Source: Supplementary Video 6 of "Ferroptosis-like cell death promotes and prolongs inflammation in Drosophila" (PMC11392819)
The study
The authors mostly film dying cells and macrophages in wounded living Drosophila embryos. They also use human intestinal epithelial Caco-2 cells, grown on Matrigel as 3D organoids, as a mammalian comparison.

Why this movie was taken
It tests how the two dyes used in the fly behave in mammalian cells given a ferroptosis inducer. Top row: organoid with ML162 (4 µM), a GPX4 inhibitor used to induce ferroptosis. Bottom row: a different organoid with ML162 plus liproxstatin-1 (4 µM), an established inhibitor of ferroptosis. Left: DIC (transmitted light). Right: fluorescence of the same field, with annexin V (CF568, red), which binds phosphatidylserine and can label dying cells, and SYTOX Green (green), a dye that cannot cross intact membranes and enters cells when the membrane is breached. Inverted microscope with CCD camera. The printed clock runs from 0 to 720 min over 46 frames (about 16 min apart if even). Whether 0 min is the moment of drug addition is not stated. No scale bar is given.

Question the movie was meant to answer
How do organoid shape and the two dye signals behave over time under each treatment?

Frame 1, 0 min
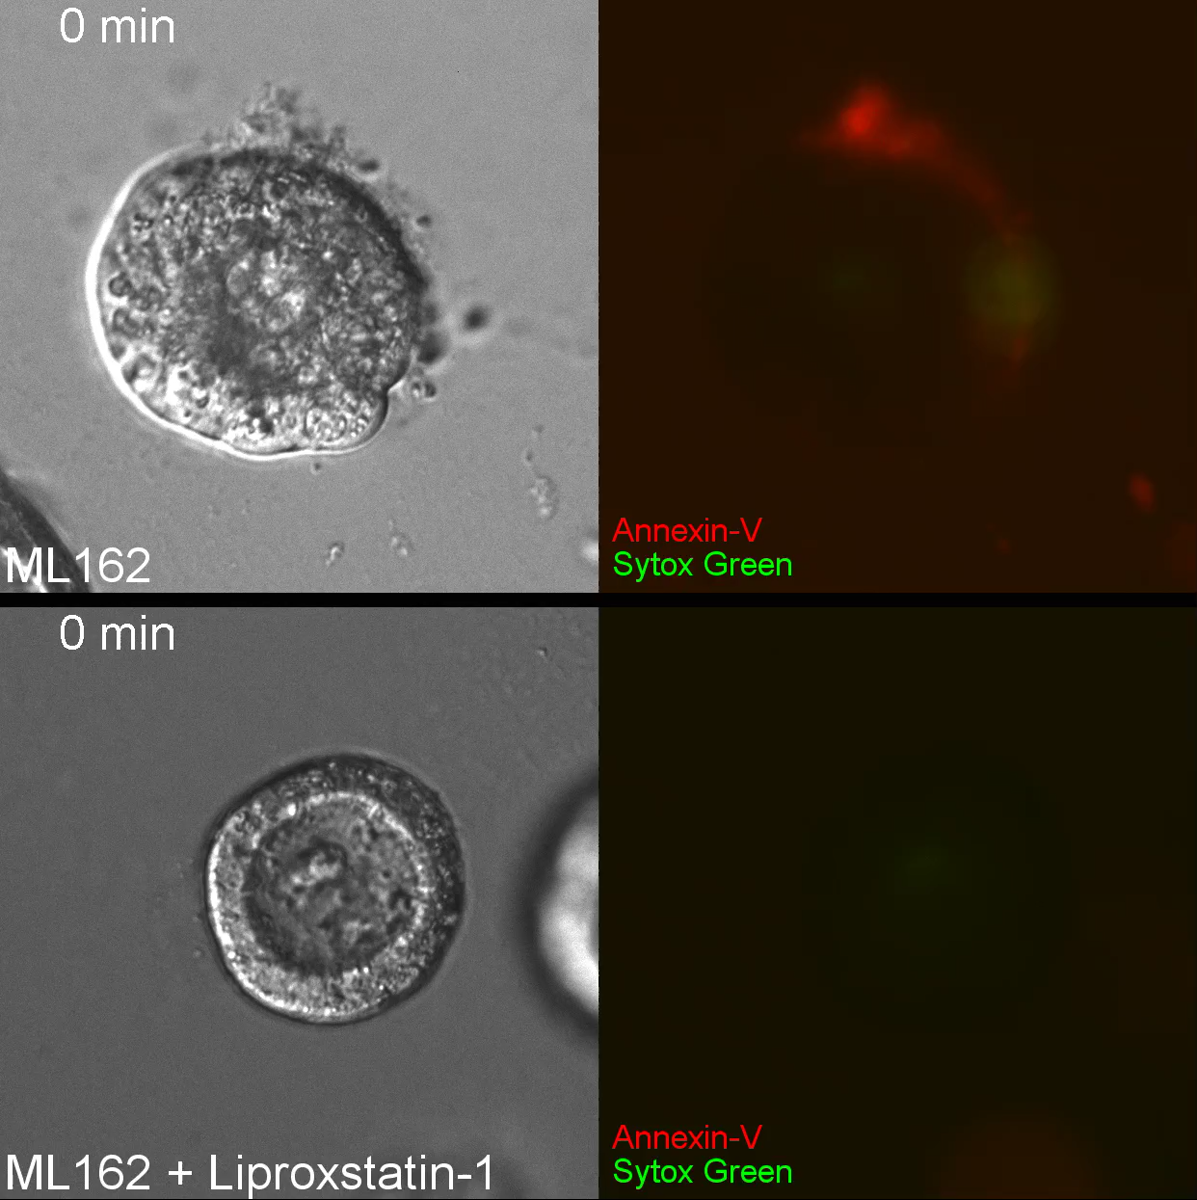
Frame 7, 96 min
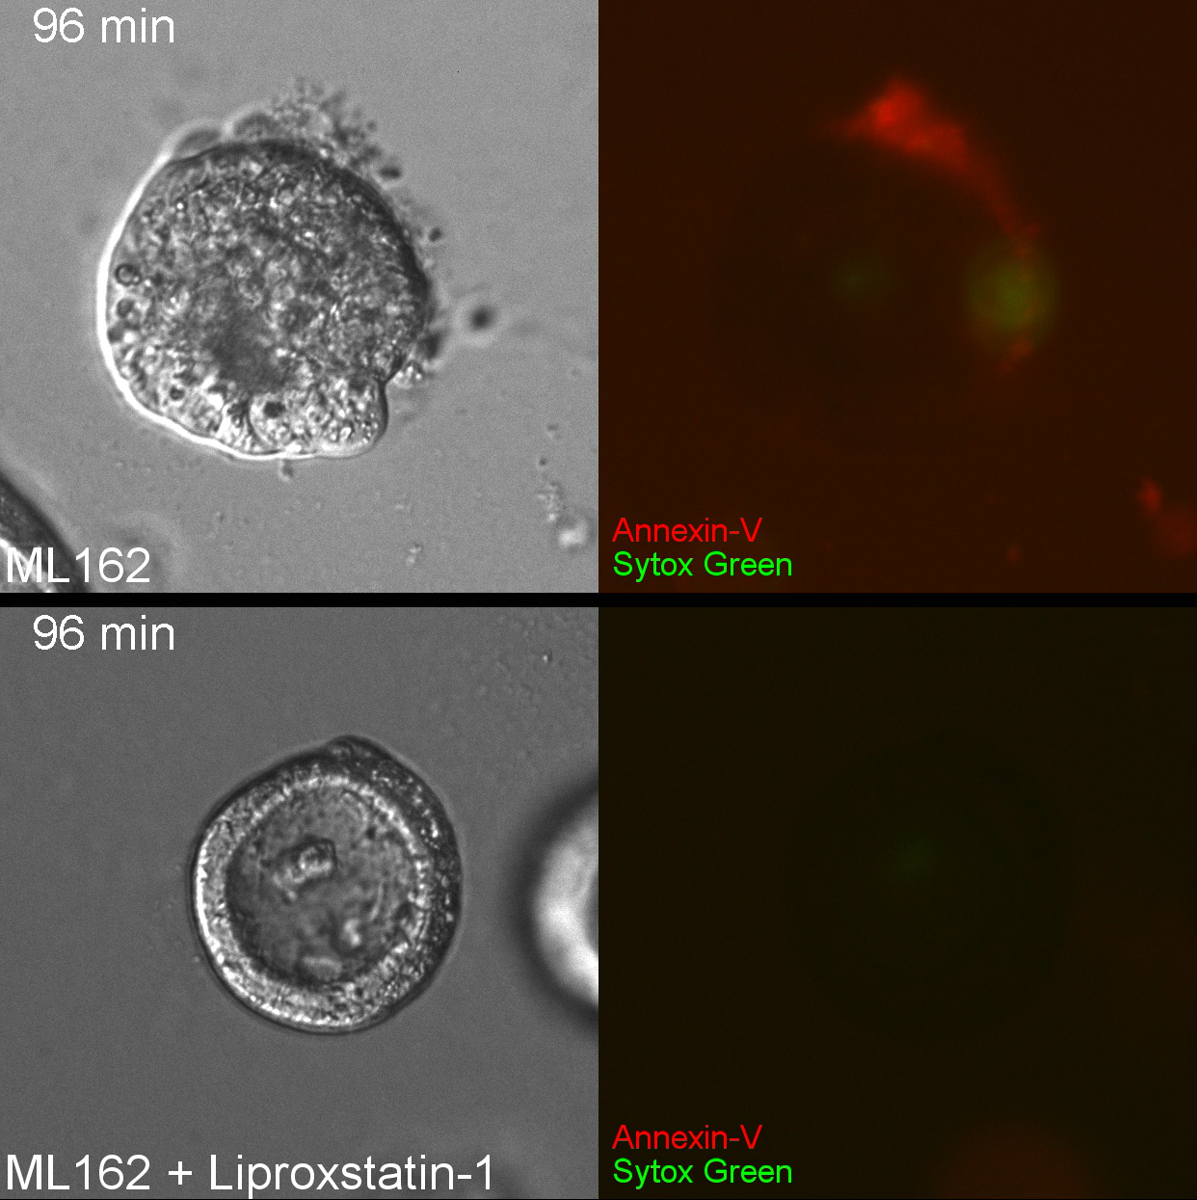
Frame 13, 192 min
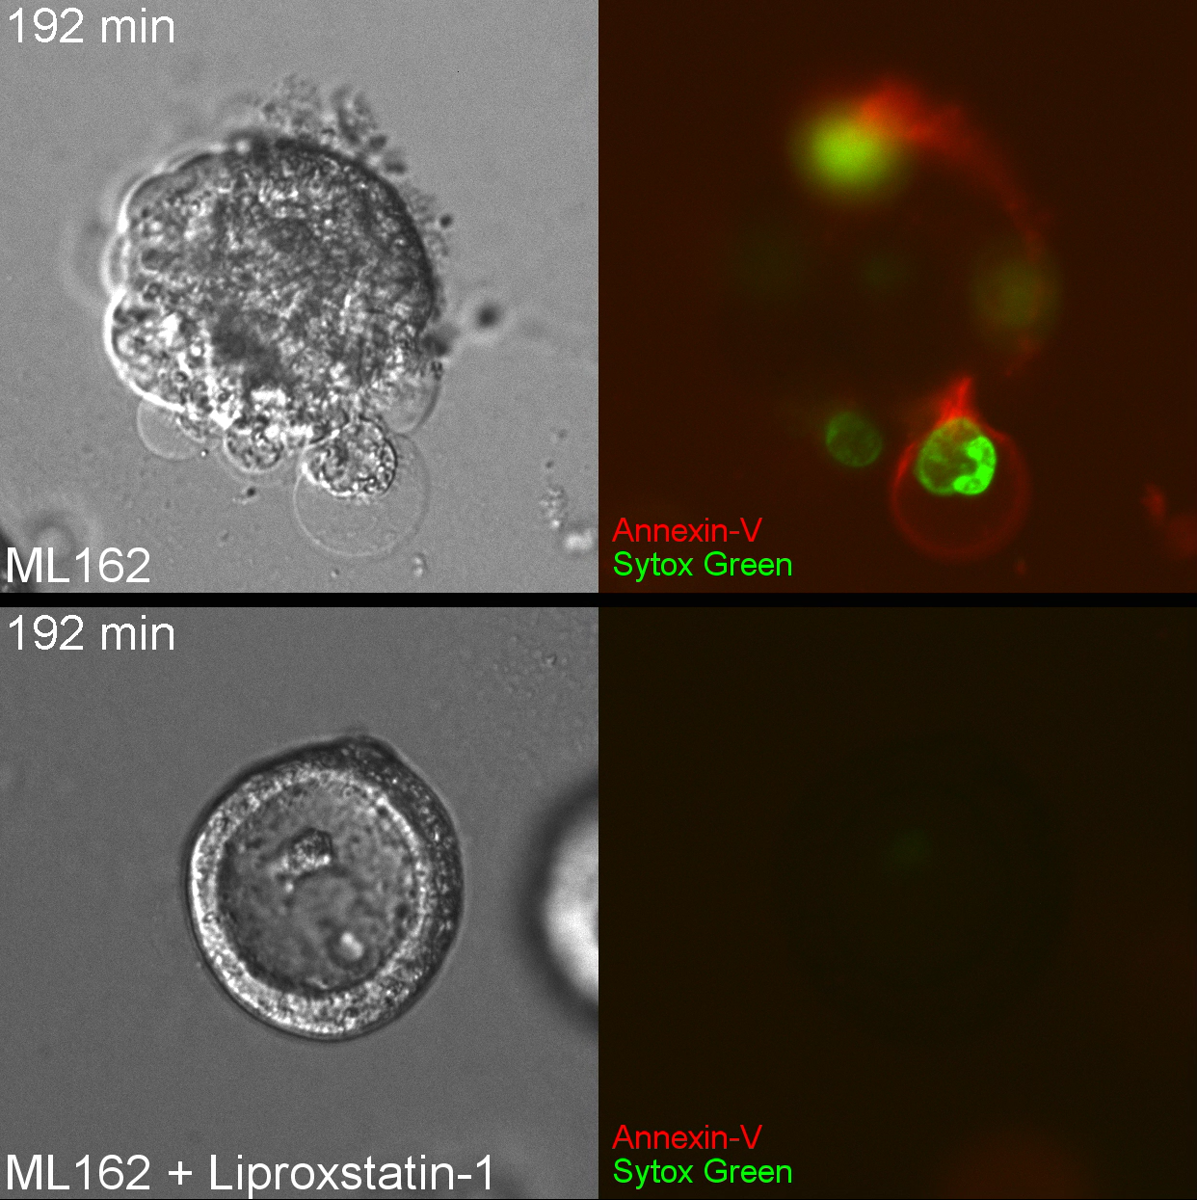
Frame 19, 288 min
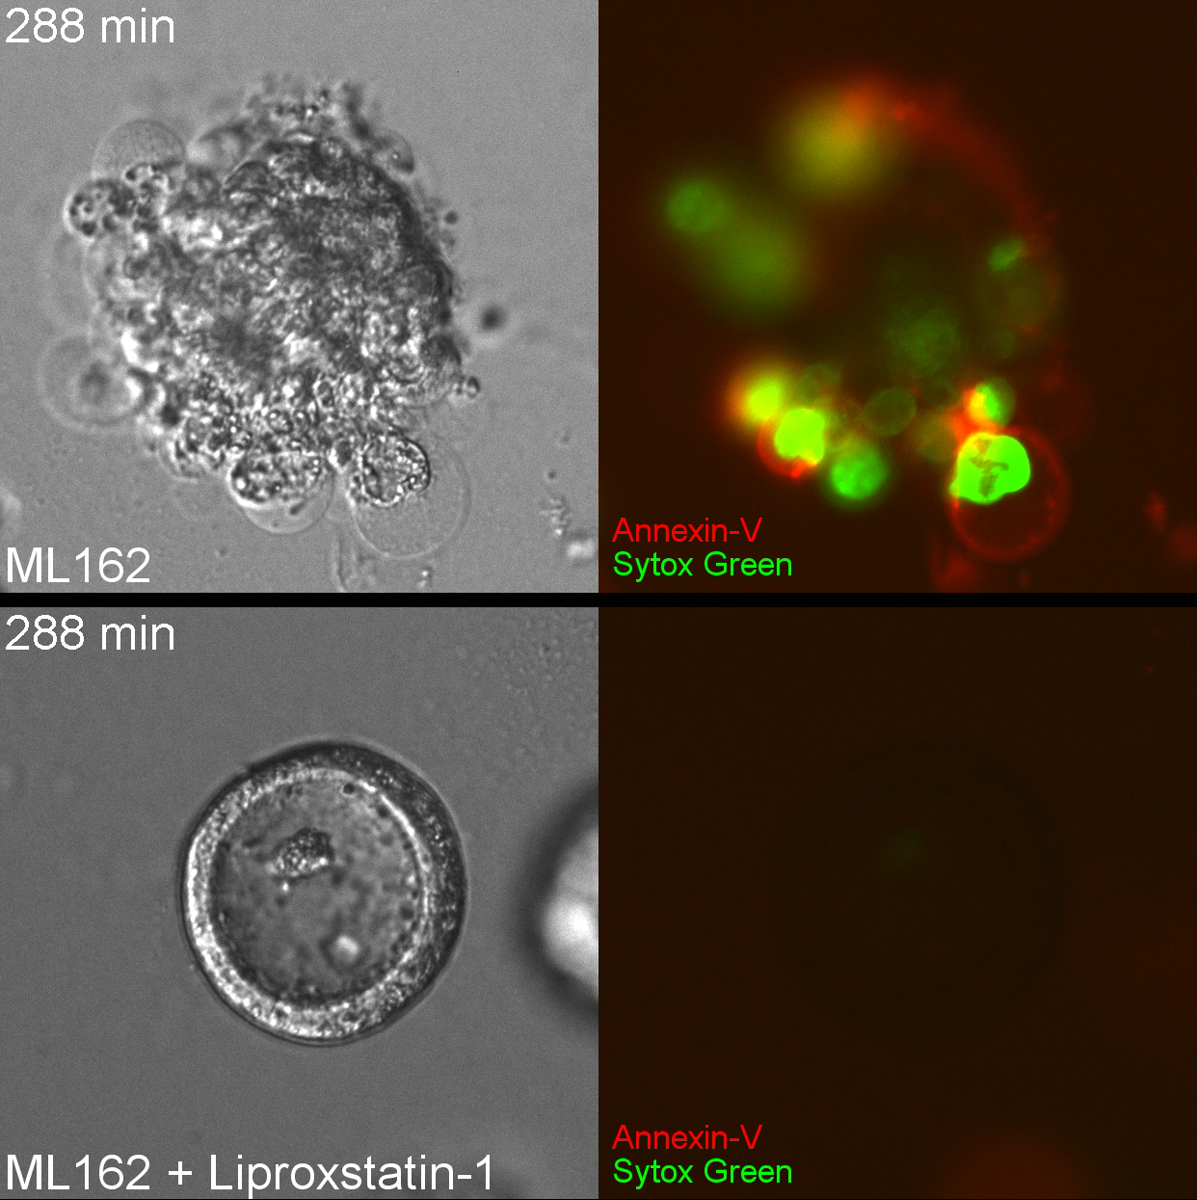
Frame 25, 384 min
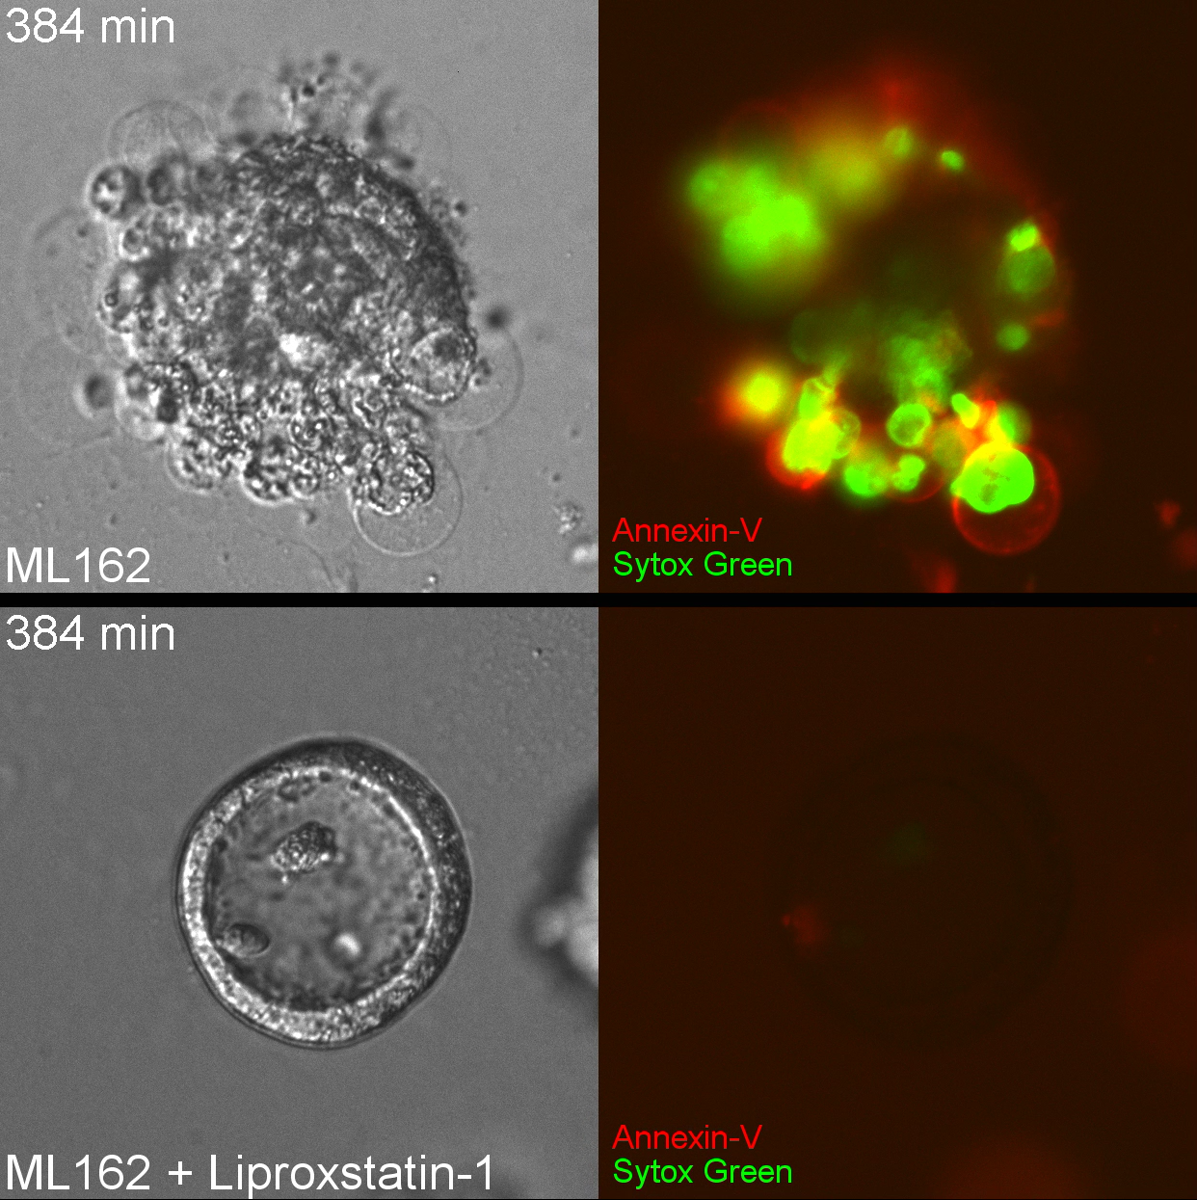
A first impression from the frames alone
Margin cells swell almost together but breach one by one. Seen: between 176 and 224 min much of this margin turns from smooth to scalloped, with several clear balloons, while only some of the bodies there carry SYTOX. More bodies become positive, or brighten, up to 304 min and later. The 30 to 50 min lag in the notes therefore may not hold for every cell, and some cells may stay swollen much longer. Inference: ion leak and swelling could be coordinated by a spreading lipid-peroxide signal, junctional coupling or a shared osmotic change, with rupture set by each cell's membrane reserve or repair. One measured dye-entry front would then hide two separately controlled steps.

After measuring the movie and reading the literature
Swelling and leakage both spread cell by cell
In one drug-treated ball of gut cells, edge cells did not balloon together: at 8 of 11 sites that could be followed, ballooning was spread over about two hours and dye leaked in within an hour of it, while 3 sites seemed to stay swollen and dye-free for two to four hours.

Limits first: one organoid, one focal plane, 16-min sampling, balloon times scored by eye and not blind. The decisive test, 3D tracking of every margin cell, cannot be done on this file.

When GPX4 is blocked, a dying epithelial cell pushes out a clear balloon and later lets in dyes that cannot cross an intact membrane. The first reader proposed that edge cells of this organoid balloon almost together but leak one by one, implying a shared swelling signal and private control of rupture.

The picture described is real. From 176 to 224 min the smooth left and lower-left edge becomes lobed while only some bodies carry SYTOX. Focus is stable in that window, and the liproxstatin-1 organoid neither balloons comparably nor takes up dye.

'Almost together' does not hold. At 8 of 11 followed sites, balloons appear from 96 to 224 min and SYTOX from 128 to 256 min, with similar spreads (SD 45 and 39 min), r = 0.91 and a lag of 30 +/- 19 min. In the reader's own region the five resolved sites give 28.6 min for both. By fixed sectors, balloon IQR exceeds SYTOX IQR in all 36 settings, though by SD the order reverses in 3, and glow biases the test. Staggered cells that swell and then leak suffice to give the mosaic.

Part of the evidence goes the other way. At 3 of 11 sites (left equator, right, top right) swelling seems to precede SYTOX by 120-240 min. With them SYTOX is twice as scattered as ballooning (ratio 2.0, bootstrap 1.0-3.2), and adding the left equator alone to the reader's region gives 27 against 100 min. That site is truly dark until frame 30, by a local-contrast test that detects the control sites. But its early change is a slight lobe rather than a clear balloon, and at the other two sites the balloon may be a neighbour's. So the reader's smaller caution, that one lag may not fit all cells, stands as possible. Dye entry also need not mean balloon collapse: the top-left balloon vanishes as dye enters, the lower-right one persists. In a fly cell dye precedes ballooning.

The paper reports universal swelling and co-labelling; Fig. 3g shows the mosaic at one time, without per-cell timing. Swelling before dye entry, heterogeneous timing and repair delays are known (PMC8167089), as is separate control of dye entry by NINJ1 (PMC10987646). No cause is tested here: lipid-peroxide spread, junctions and membrane reserve remain speculation. The finding is mainly asynchronous ferroptosis. A follow-up should track the possible slow cells by confocal at 1-2 min with a membrane marker.

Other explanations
1. Slow-rupture tail: swelling starts in a staggered way but some cells resist rupture for hours; about 20%. For: 3 of 11 sites; left equator dark until frame 30. Against: at the left equator only slight lobes, not a clear own balloon, are seen early; at top right and right the balloon may belong to a neighbour.
2. Coordinated swelling (reader's reading); about 5%. For: several balloons fall within 176-224 min, and with the slow site included SYTOX is the more scattered (27 vs 100 min). Against: SYTOX is equally grouped at the 5 resolved sites of that region (28.6 vs 28.6); balloons elsewhere begin at 96-112 min.
3. Focus or viewing artefact; about 5% for the scalloping. Against: stable sharpness to frame 24, clear-rimmed balloons. Out-of-focus glow does limit matching at upper left.
4. Labelling: SYTOX marks the granular body, not the clear balloon, so a dark balloon alone is uninformative; contributes under all accounts, not given a separate share.

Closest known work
Nearest opened: PMC8167089: single-cell timing of calcium, rounding with one swelling bleb, then PI entry in GPX4-inhibited or erastin-treated monolayer cells; says heterogeneity masks bulk timing; ESCRT-III repair delays death. Same sequence and heterogeneity; differs in monolayer and finer sampling. Left as new here: only the possible 2-4 h swollen, dye-free sites in an organoid.
PMC10987646 (opened): NINJ1 not needed for swelling but needed for dye entry; ML162 used. Already separates the two steps.
PMC10657445 (opened): swelling activates NINJ1; osmoprotectant delays permeabilization; ML162 used.
PMC11947162 (opened) and PMC11639682 (opened): spread through contacts, or as ROS trigger waves.
PMC13440254 (opened): review citing Riegman 2020 (PMC7644276, not readable; title only: osmotic mechanism, propagation independent of rupture), the closest lead for propagation uncoupled from rupture, and Das 2026 on heterogeneous death profiles (not found; title only).

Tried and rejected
Small-box automatic balloon detection failed: boxes caught the original edge or debris (top-left fires at 208 against a visible balloon at 96; empty box fires at 352); not used. Automatic outline too coarse for single balloons. Sector analysis kept only as a population check because glow leaks between sectors; the two wide-angle sectors at the top gave no DIC value. Late SYTOX brightness is clipped and not used for timing.

